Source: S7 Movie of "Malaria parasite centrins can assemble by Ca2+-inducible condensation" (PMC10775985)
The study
Centrins are small calcium-binding proteins found at eukaryotic centrosomes. The authors make centrins of the malaria parasite Plasmodium falciparum and other species in E. coli, purify them, and test in vitro whether and how they self-assemble when calcium is added; they also study centrin in living blood-stage parasites.

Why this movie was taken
It is a lower-temperature version of a recording otherwise made at 37°C. There are no cells: the field is a well containing a solution of purified, 6His-tagged P. falciparum centrin 3 (PfCen3-6His, 193 µM) in 50 mM BisTris, pH 7.1, at 32.5°C, with CaCl2 added to 2 mM. Single panel, greyscale transmitted light (DIC according to the methods), no fluorescent marker. 1 s between frames; the printed clock gives approximate seconds after calcium, from 100 to 368 s. Field 50 x 50 µm. The caption also lists EDTA (a calcium chelator, 10 mM), but the labels on the first and last frames mention only calcium, so whether it is added here is unsure.

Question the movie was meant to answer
What does the PfCen3 solution look like after calcium at this temperature, and do any objects present change in number, size, shape or contact with each other over time?

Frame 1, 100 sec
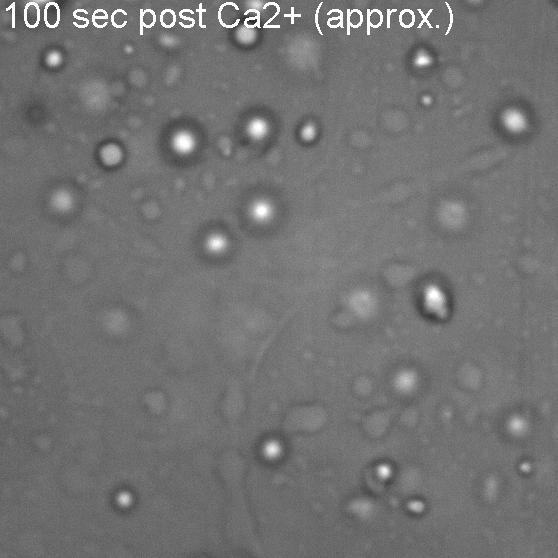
PfCen3 is one of the malaria parasite's centrins, small proteins with calcium-binding EF-hands; here it stands alone, without cells or partner proteins, so anything that forms must come from the protein, its His tag, calcium and buffer. In centrins generally, calcium binding changes the EF-hand domains' conformation and can expose hydrophobic surfaces, favouring contacts between molecules. At 193 µM, many weak contacts could make the protein separate into a dense and a dilute phase, whereas stronger, fixed contacts would give solid aggregates. Watching for fusion and rounding tests which it is, and the lower temperature tests how easily assembly proceeds.

By 100 s the solution is already divided: dozens of refractile bodies, the distinct ones roughly 1–2.5 µm across, lie in a smooth surrounding solution. Most are round, as surface tension would make liquid droplets, though one still image cannot prove fluidity. Their differing sharpness partly reflects different depths. The fainter, flatter patches with uneven outlines are probably protein-rich material spread on the glass. One lobed body could be droplets merging or a stuck clump. With no pre-calcium frame, this view alone cannot show that calcium triggered assembly.

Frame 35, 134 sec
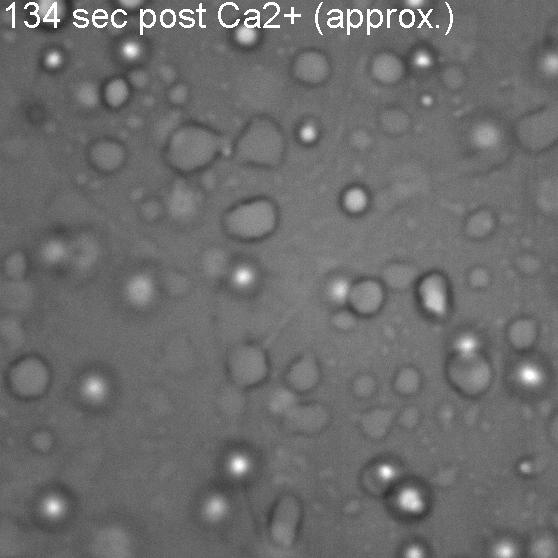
PfCen3 is behaving as a liquid that wets the glass. The two neighbouring bright spheres in the upper part of the field sink to the surface and within about 6 s flatten into patches, now about 4–5 µm wide. Spreading this fast needs molecules that rearrange freely, so their contacts are probably weak and short-lived. It also supports the earlier guess that the faint patches are protein spread on glass; their angular outlines suggest edges pinned by the surface.

Fusion now appears too. Near the lower edge, two small touching droplets at 123 s are one elongated body by 128 s and a smoother ellipse by 134 s. Above the centre, a bright droplet meets a flattened patch at 128 s, and by 134 s a single larger oval remains.

The lobed body and a growing clump near the lower edge have not rounded up, perhaps because they are pinned or less fluid. More bodies are visible, but settling from above could explain that without new condensation.

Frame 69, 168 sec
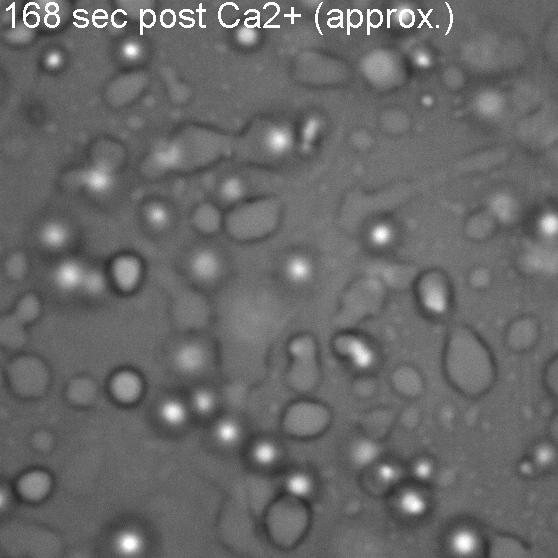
PfCen3 is moving from suspended droplets into a wetting layer, as more droplets land, spread and fuse. A droplet beside the large patch right of centre touches it by 140 s, shares a neck by 145 s and is a smooth teardrop by 151 s. The shape then holds until 168 s, so surface tension smooths the outline quickly but probably cannot free a contact line pinned to the glass. The paired upper patches are now nearly or fully joined at a narrow waist, again without rounding.

The bright sphere right of the upper centre collapses by 145 s into a faint, elongated film. Such fading is more likely thinning by spreading than dissolution, since refractile droplets keep arriving.

Not every contact fuses quickly: a small two-part body at the upper patches' right and a bent one right of centre stay lobed for at least 11 s. These may be less fluid, or pinned. The lobed body noted earlier has become smoother, which favours slow merging over a rigid clump.

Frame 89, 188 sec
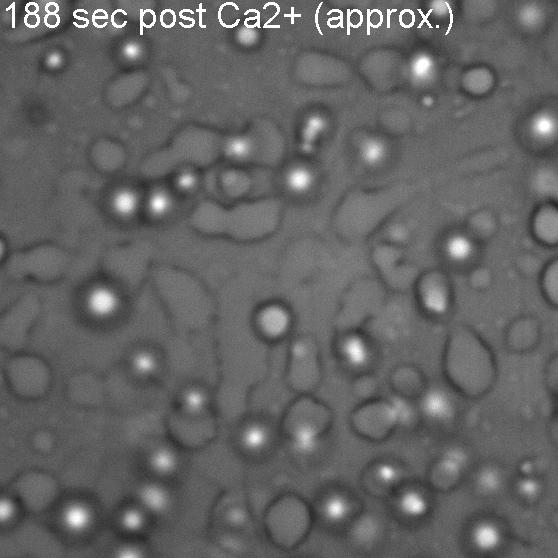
PfCen3 keeps raining onto the glass and joining the wetting layer. A diffuse glow near the centre sharpens into one droplet by 175 s and a crisp sphere by 188 s, which strengthens settling as a source of new bodies, though it doesn't exclude fresh condensation. Below it, another sphere is sharply outlined at 181 s, is collapsing into a patch by 185 s and is fainter at 188 s.

Settled protein also still accepts new material: a droplet right of the upper centre reaches the faint film and by 178 s has become a broad patch with a tail, supporting thinning rather than dissolution. Above the centre, two patches separate at 168 s become one body with a shallow waist by 185 s, probably bridged by a droplet seen at their gap at 181 s.

The bent body right of centre has compacted, suggesting slow fusion, while the small two-part body remains lobed. Bright droplets overlying patches without merging are probably still above them.

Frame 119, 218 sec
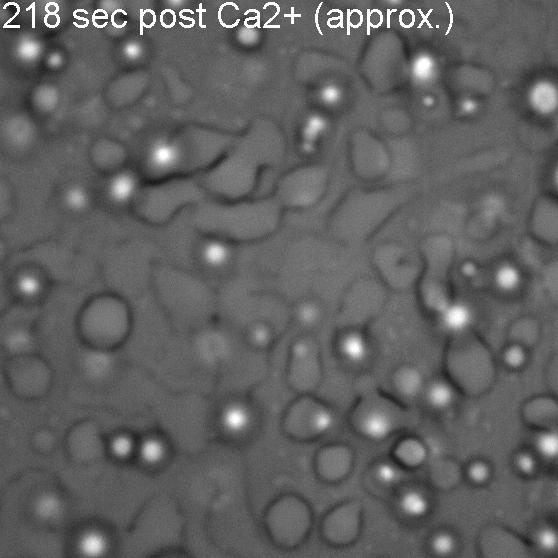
PfCen3 droplets go on landing and feeding the wetting layer, and their fate depends on where they land. The large sphere left of centre lands by 208 s and spreads to a disc over 4 µm wide that is still round at 218 s, as surface tension would make it where pinning is weak. The central sphere flattens by 193 s and is then lost in the faint film, probably because it spread over glass already coated with protein.

Above the centre, several droplets land among older patches, and a large one is drawn into them by 208 s, leaving a winding, joined body. Right of centre, a droplet lands on the lobed body present since the first view and is joined to it by a waist at 213 s, so that body is still fluid enough to fuse.

Not all the protein wets: several bright bodies, including the small lobed one and the compacted bent one, stay fixed for 30 s without flattening. They are probably attached, perhaps less fluid, or on less wettable spots. Nothing suggests dissolution, as a chelator might cause.

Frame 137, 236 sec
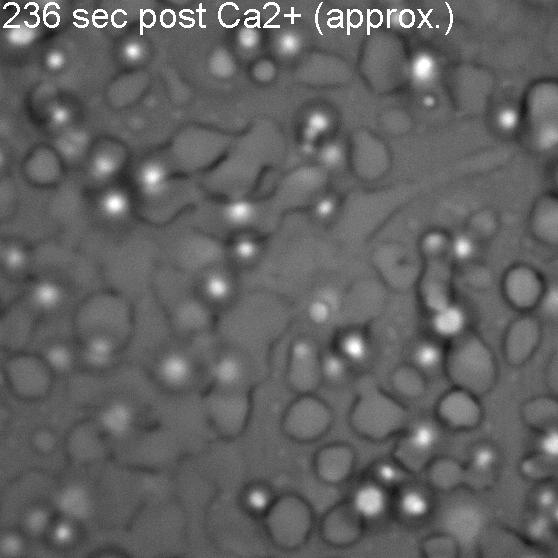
PfCen3 stays liquid, and its droplets are still landing and fusing almost four minutes after calcium. At the right, a droplet beside a patch has become one smooth oval by 221 s, which then holds its shape. Lower down, the droplet next to a patch below the centre is absorbed just as fast, leaving a rounder outline.

Two neighbouring droplets at the lower left collapse one after the other, the left by 221 s and the right by 227 s, then spread into an irregular film by 236 s. The disc left of centre keeps widening and loses its crisp rim, so its round shape was a stage in slow spreading rather than an endpoint.

Two bright droplets at the upper left wander over settled patches without fusing, probably because they are still suspended and carried by diffusion or weak flow. The small lobed body is still lobed, so a minority of the material resists wetting. Nothing suggests dissolution.

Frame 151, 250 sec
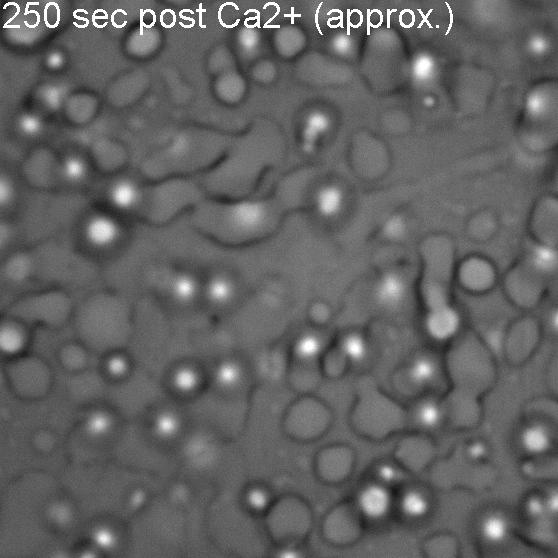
PfCen3 now appears to fuse in suspension as well as on the glass. At the upper left, two blurred droplets touch at 241 s, form a single elongated body by 243 s and become a larger, nearly round sphere by 250 s. With no contact line to hold it, surface tension can finish the rounding in under 10 s. This supports pinning, rather than stiff protein, as the main reason settled patches keep their waists, although droplets at different depths could briefly look joined.

On the glass, a droplet above the centre enters the older patches by 243 s, and their margin bulges as it spreads. Right of centre, a bright settled oval and the patch above it join between 243 and 245 s, then dim and keep a broad waist. The lobed body nearby, which has taken in a droplet at one end, has smoothed into a column; the droplet joined to its other end is still bulbous.

At the left, a droplet lands and spreads sideways into an elongated patch by 248 s, probably along older film. The small lobed body remains unrounded.

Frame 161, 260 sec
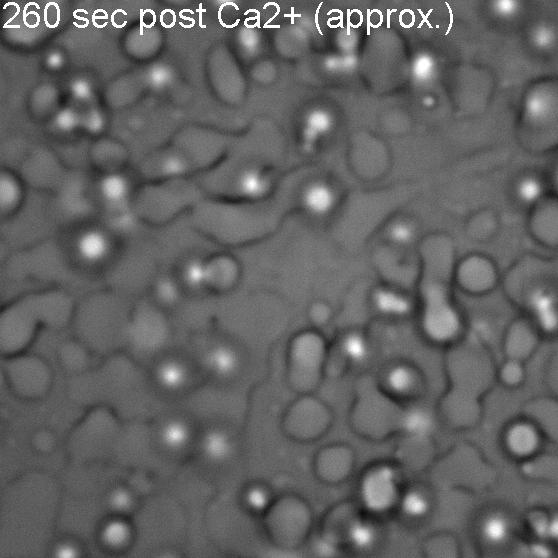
PfCen3 droplets go on landing and fusing on the glass, and the settled protein still relaxes within seconds. Near the top, a two-lobed pair of patches becomes one smooth oval by 255 s, so a waist is not always pinned. Below the centre, a droplet beside a patch flattens by 255 s and joins it as a capsule-shaped body by 258–260 s, while at the left edge another merges with the patch above it into a hook, its bend probably held by the contact line.

Contact alone doesn't guarantee quick fusion. Of two neighbouring droplets left of centre, the right one flattens into a disc by 255 s, yet its smaller partner still looks bright and distinct at 260 s; it may be higher up, or joined only by a narrow neck. Three droplets cluster at the upper left without rounding together.

At the lower left, two more droplets collapse, one into an irregular patch and the other into film too thin to distinguish. The small lobed body persists, and nothing suggests dissolution.

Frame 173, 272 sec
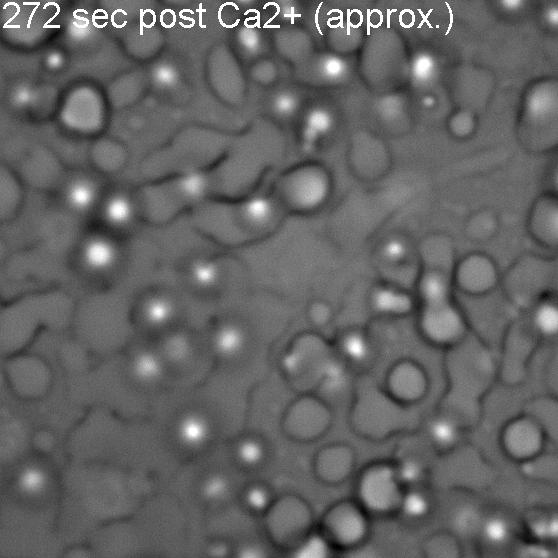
PfCen3 liquid still fuses and relaxes within seconds, and some earlier "stubborn" contacts were only waiting. The three clustered droplets at the upper left, unfused at 260 s, are one triangular body by 262 s and a blunt, rounded one about 4 µm wide by 272 s. Joining is thus faster than rounding, probably because the merged body is touching the glass. Near the top, a two-part bright body becomes a single sphere by 262 s.

Left of centre, the flattened disc fades into film by about 266 s while its bright partner stays compact, favouring a partner that is higher up or not truly connected.

On the glass, the bright sphere above the centre swells sideways into an oval about 5 µm wide by 268 s, and at the right a small disc merges with the patch above it into a column. Blurred droplets left of centre sharpen over existing film, so settling continues. The small lobed body still hasn't rounded, and nothing suggests dissolution.

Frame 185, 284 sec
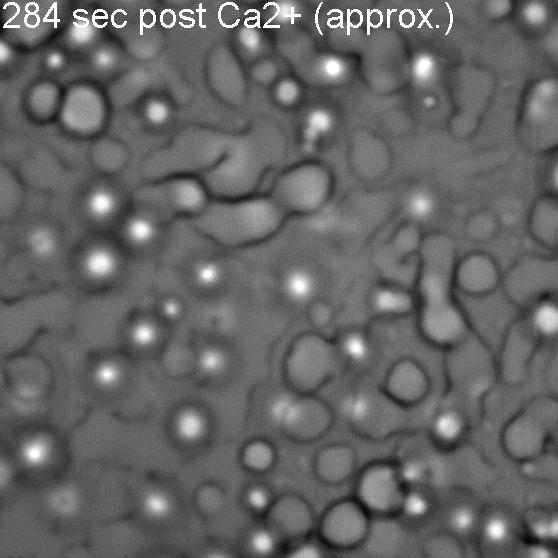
PfCen3 droplets still land and wet the glass, and how far they spread probably depends on what lies beneath. Left of centre, a droplet sharpens by 274 s, flattens into a disc by 278 s and is nearly invisible at 284 s, probably thinning over existing film. A similar droplet below the centre becomes a disc by 274 s but stays compact for 10 s, as if pinned.

Above the centre, a droplet merges with the patch beneath from about 274 s, smoothing it into a broad capsule, while its neighbour flattens by 284 s. At the upper right and lower right, small discs join neighbouring patches but keep notches.

Suspended bright droplets left of centre wander about 2–4 µm in 12 s, in different directions and without fusing, as diffusion alone could move them. Bright bodies among the older patches stay put, so those are attached. A diffuse glow near the centre focuses into a droplet, consistent with continued settling. The small lobed body persists, and nothing suggests dissolution.

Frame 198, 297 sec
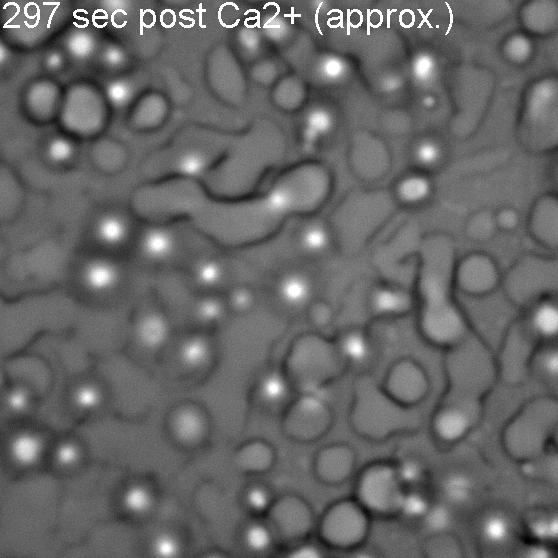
PfCen3 in the wetting layer is now evening out over distances larger than a single droplet. Above the centre, the broad capsule and the flattened droplet beside it become one long, bent body: the bright part of the newcomer dims by about 290 s and the dark waist between them fills in, as expected if liquid flows from thicker to thinner parts. The outline stays bent, probably because its edge is pinned. The rounded body at the capsule's other end is less certain. A dimmer waist still separates it at 293 s, and a droplet overhead, first a glow over the rounded body at about 291 s and then a bright spot at the waist from 295 s, hides the junction afterwards.

Landing continues. At the upper left a sphere flattens into an oval by 293 s, while at the lower right one dims and joins the patch above it as a rounded end. New droplets sharpen right of centre, consistent with settling.

The two large rounded bodies at the upper left stay side by side without fusing for all 13 s, so close contact again doesn't guarantee coalescence; a thin layer of solution may separate them. The small lobed body also persists, and nothing suggests dissolution.

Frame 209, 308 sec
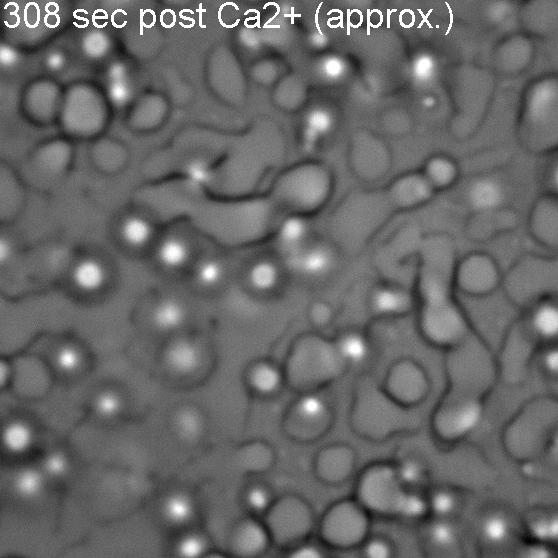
PfCen3 droplets still land and fuse, but the long curved body above the centre still cannot be shown to include its rounded end. The bright spot at that junction slides off by about 301 s, confirming a droplet overhead, and leaves a dim waist much like the one present before it arrived, perhaps deepened by the droplet's own dark halo. A bridge at that waist is therefore possible but not demonstrated. The opposite end loses its rounded outline, probably by spreading into neighbouring film.

Right of centre, a droplet touches the settled oval by about 302 s and flattens, leaving a notched pair at 308 s. At the lower right, another joins a rounded patch. Near the lower edge, a small bright droplet that had sat fixed in the early clump begins to open a waist into the large body beside it from about 304 s, so staying put for minutes did not make it solid.

Left of centre, a bright droplet broadens and dims between 304 and 306 s without gaining a sharp rim, and two faint neighbours converge and then fade. All stay blurred rather than flattening, so they have probably drifted out of focus in suspension.

The large upper-left bodies remain unfused, and the small lobed body persists, with no general dissolution.

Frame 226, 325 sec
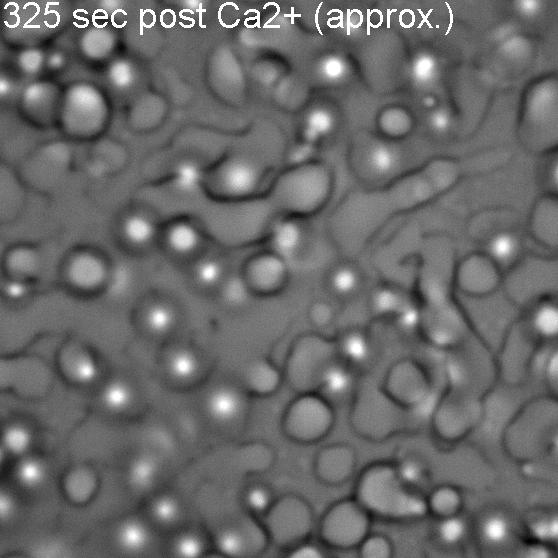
PfCen3 droplets landing on settled patches now test the pinning idea. Below the centre, the droplet overlying a disc merges into it by about 314–316 s; the disc becomes brighter and more domed but stays about 4 µm wide. To the right of the top centre, a droplet landing on a faint patch likewise leaves a crisp disc by 322 s, about 2.6 µm wide, as the patch was. Added liquid thickens these patches instead of widening them, as expected if their edges are pinned.

Elsewhere edges give way: the notched pair right of centre elongates into a ribbon continuous with neighbouring film, and the nearby column's bulbous end fades, probably by spreading, though blurred droplets overhead obscure it. Near the lower edge, the long-fixed bright droplet is one with the large body beside it by about 311 s, but the pair keeps a notch instead of rounding.

At the upper left, a stacked pair becomes one sphere over roughly 10–15 s. At the left, a droplet flattens by 319 s while a smaller one at its edge stays distinct. The large upper-left pair remains unfused, and the small lobed body persists. New droplets keep coming into focus, so nothing suggests dissolution.

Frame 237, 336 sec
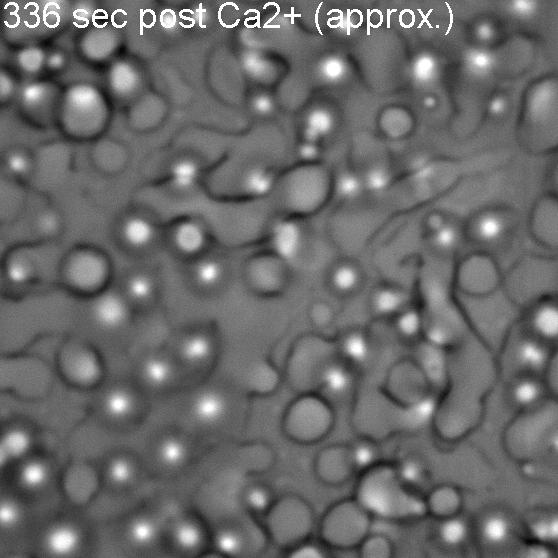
PfCen3 that lands on a settled patch can still either thicken it or drain away into film. At the left, the droplet perched on the rim of an oval patch sinks in by about 332 s; the patch becomes a smoother dome but hardly widens, again as expected of a pinned edge. Other bodies lose height: near the top, an almond-shaped patch fades to a faint outline by about 330 s, and the ribbon right of centre loses its bulbous end, probably by spreading. The nearby column now runs continuously into the rounded patch below it, though drifting droplets hid the moment of joining.

Left of centre, two droplets swing past each other about 3 µm apart and separate, so proximity alone brings no fusion and they show no strong attraction at that range. Blurred droplets nearby sharpen as settling continues. The large upper-left pair and the small lobed body persist, without general dissolution.

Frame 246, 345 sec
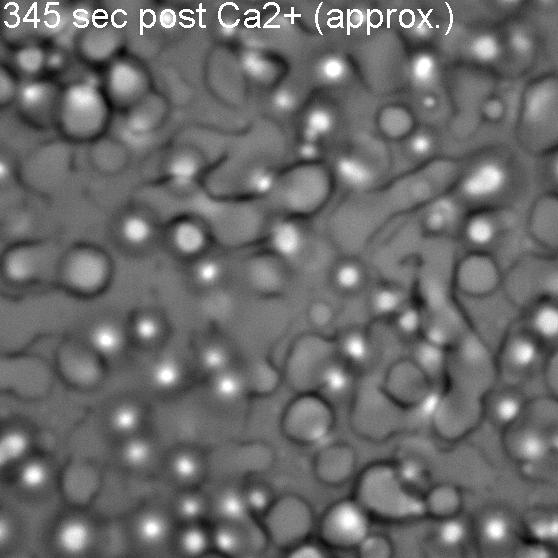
PfCen3 droplets still fuse and wet the glass nearly six minutes after calcium. Right of the upper centre, two droplets that are still resolved at 343 s become one oblique, elongated body by 344–345 s. Farther right, a glow sharpens into a bright body by 340 s, then lengthens to about 4 µm, probably as another droplet joins. Neither has rounded by 345 s; surface contact could hold them, or droplets at different depths may only overlap.

At the left, a bright droplet sinks into the patch beneath by about 342 s, leaving a dome that seems continuous with the neighbouring disc. Near the bottom, a disc brightens from about 339 s without widening, consistent with a droplet thickening a pinned patch. The oval dome I described at the left loses height by 344 s within a nearly fixed outline, so its liquid probably drains into adjoining film.

Suspended droplets nearby approach within 2–3 µm without fusing. The upper-left pair and small lobed body persist, without general dissolution.

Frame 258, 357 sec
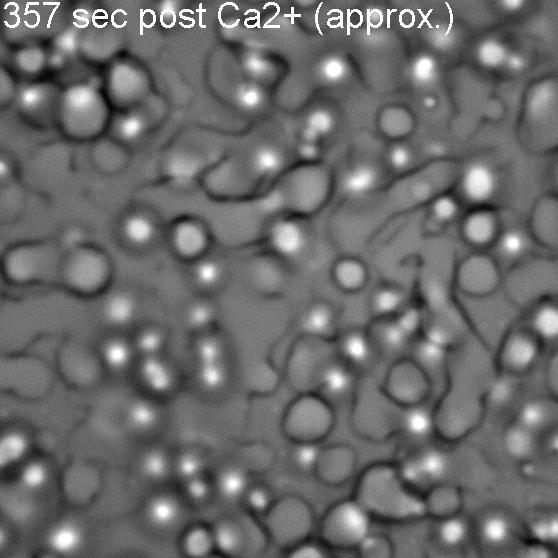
PfCen3 droplets can still round up after joining. The elongated body I left open at the upper right shortens from about 349 s and is nearly spherical by 357 s, while the oblique one right of the upper centre is already compact by about 351 s. That favours real fusion over mere overlap, driven by surface tension without a pinned edge.

Other contacts are slower. Left of centre, two droplets drift together by about 351–353 s and another small body lengthens as a second droplet probably arrives from a different depth; both pairs are still two-lobed at 357 s. They may be stacked, separated by thin solution, or just beginning to fuse.

On the glass, spheres near the centre and at the right flatten into crisp discs about 3 µm wide, probably pinned early. An elongated patch near the bottom partly fades, probably by thinning into film.

The large upper-left pair and small lobed body persist, and blurred droplets keep sharpening, with no general dissolution.

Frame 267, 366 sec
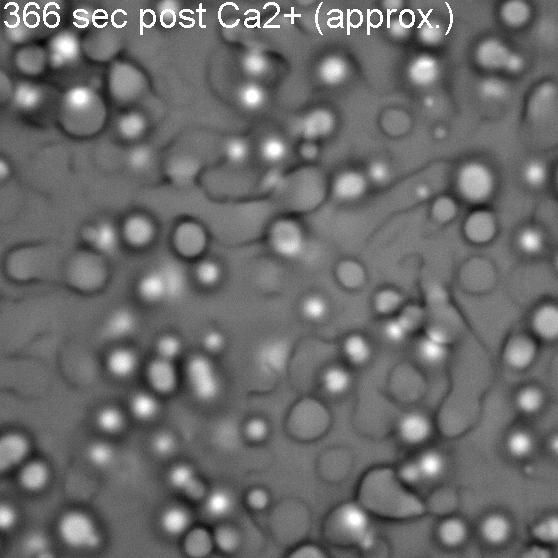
PfCen3 pairs that were two-lobed at 357 s are now merging, though slowly. Left of centre, the left-hand pair blurs its division and is a smooth oval about 3 µm long by 366 s. The neighbouring pair tilts as a unit between about 360 and 363 s, then becomes a short rod with only a shallow waist. Turning together argues for a real connection rather than chance overlap, and against firm pinning to the glass. Their slow rounding therefore may reflect a narrow early neck or less fluid protein, although the last view's softer focus exaggerates the smoothness.

Below them, three droplets line up by about 363–364 s without becoming one, so contact and fusion remain separate steps.

The abrupt fading of films and broadening of bright bodies after 364 s probably comes from a focus shift, not dissolution. Numerous droplets remain in view, so unmerged liquid is still available above the glass. The small lobed body now looks more like a round droplet beside another, making its supposed stiffness doubtful.

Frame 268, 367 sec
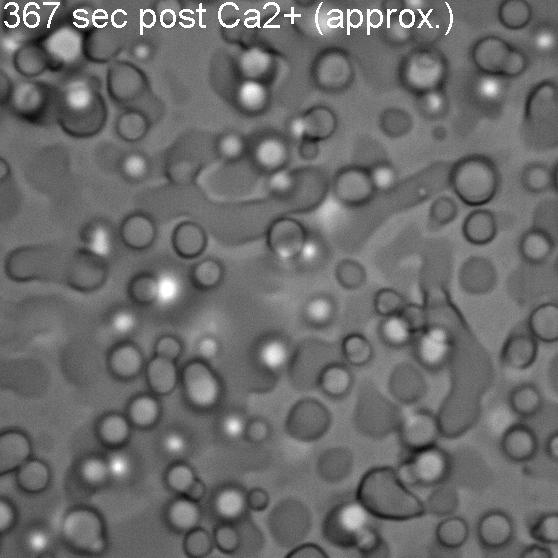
PfCen3 has not changed much in this second; a further focus shift, with nearly every droplet gaining a dark rim at once, shows the same liquid more clearly. Broad, uniform films are plainly visible again among the droplets, so their earlier fading was optical, and the protein remains spread over much of the glass. This supports thinning into film over dissolution.

The two slowly merging pairs left of centre now each have one continuous outline: the left is a smooth oval touching a separate small droplet, and the right is egg-shaped with no clear waist. That favours real fusion, although the right body's brighter lower end leaves some depth overlap possible. The two round droplets below keep separate rims, so they are still unfused.

Another apparent contact left of centre now shows one rimmed droplet beside a bright, differently focused one. They probably lie at different heights, so some earlier "unfused contacts" may never have been contacts at all.

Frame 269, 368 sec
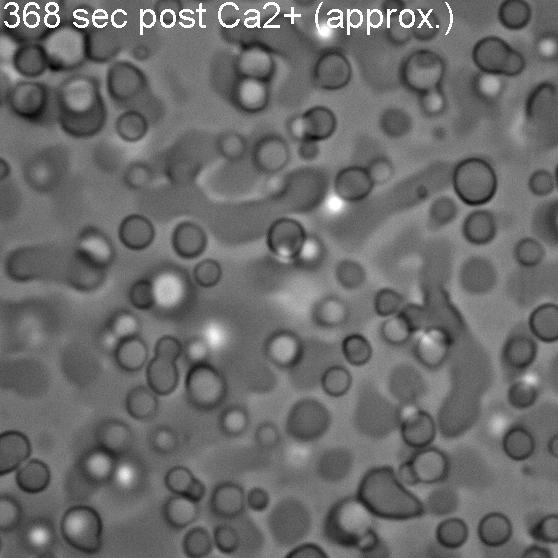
PfCen3 is still fusing as the recording ends. Left of centre, the smooth oval and the small droplet touching it at 367 s now share one outline with an open waist, so a liquid bridge has probably just formed between them, although the continuing focus shift may sharpen this view. The neighbouring egg-shaped body is nearly round, which makes its fusion more convincing than depth overlap.

Of the two round droplets below them, one has moved away, widening their centre-to-centre distance from about 3 to 4 µm. They were therefore close or only loosely touching, not slowly fusing.

At 368 s, suspended droplets, pinned patches and thin films still coexist, with no general dissolution. Under these conditions, PfCen3 mostly behaves as a liquid that coalesces and wets glass. The movie cannot show that calcium started this, because it has no view before calcium, and settling prevents a reliable count of newly formed droplets.

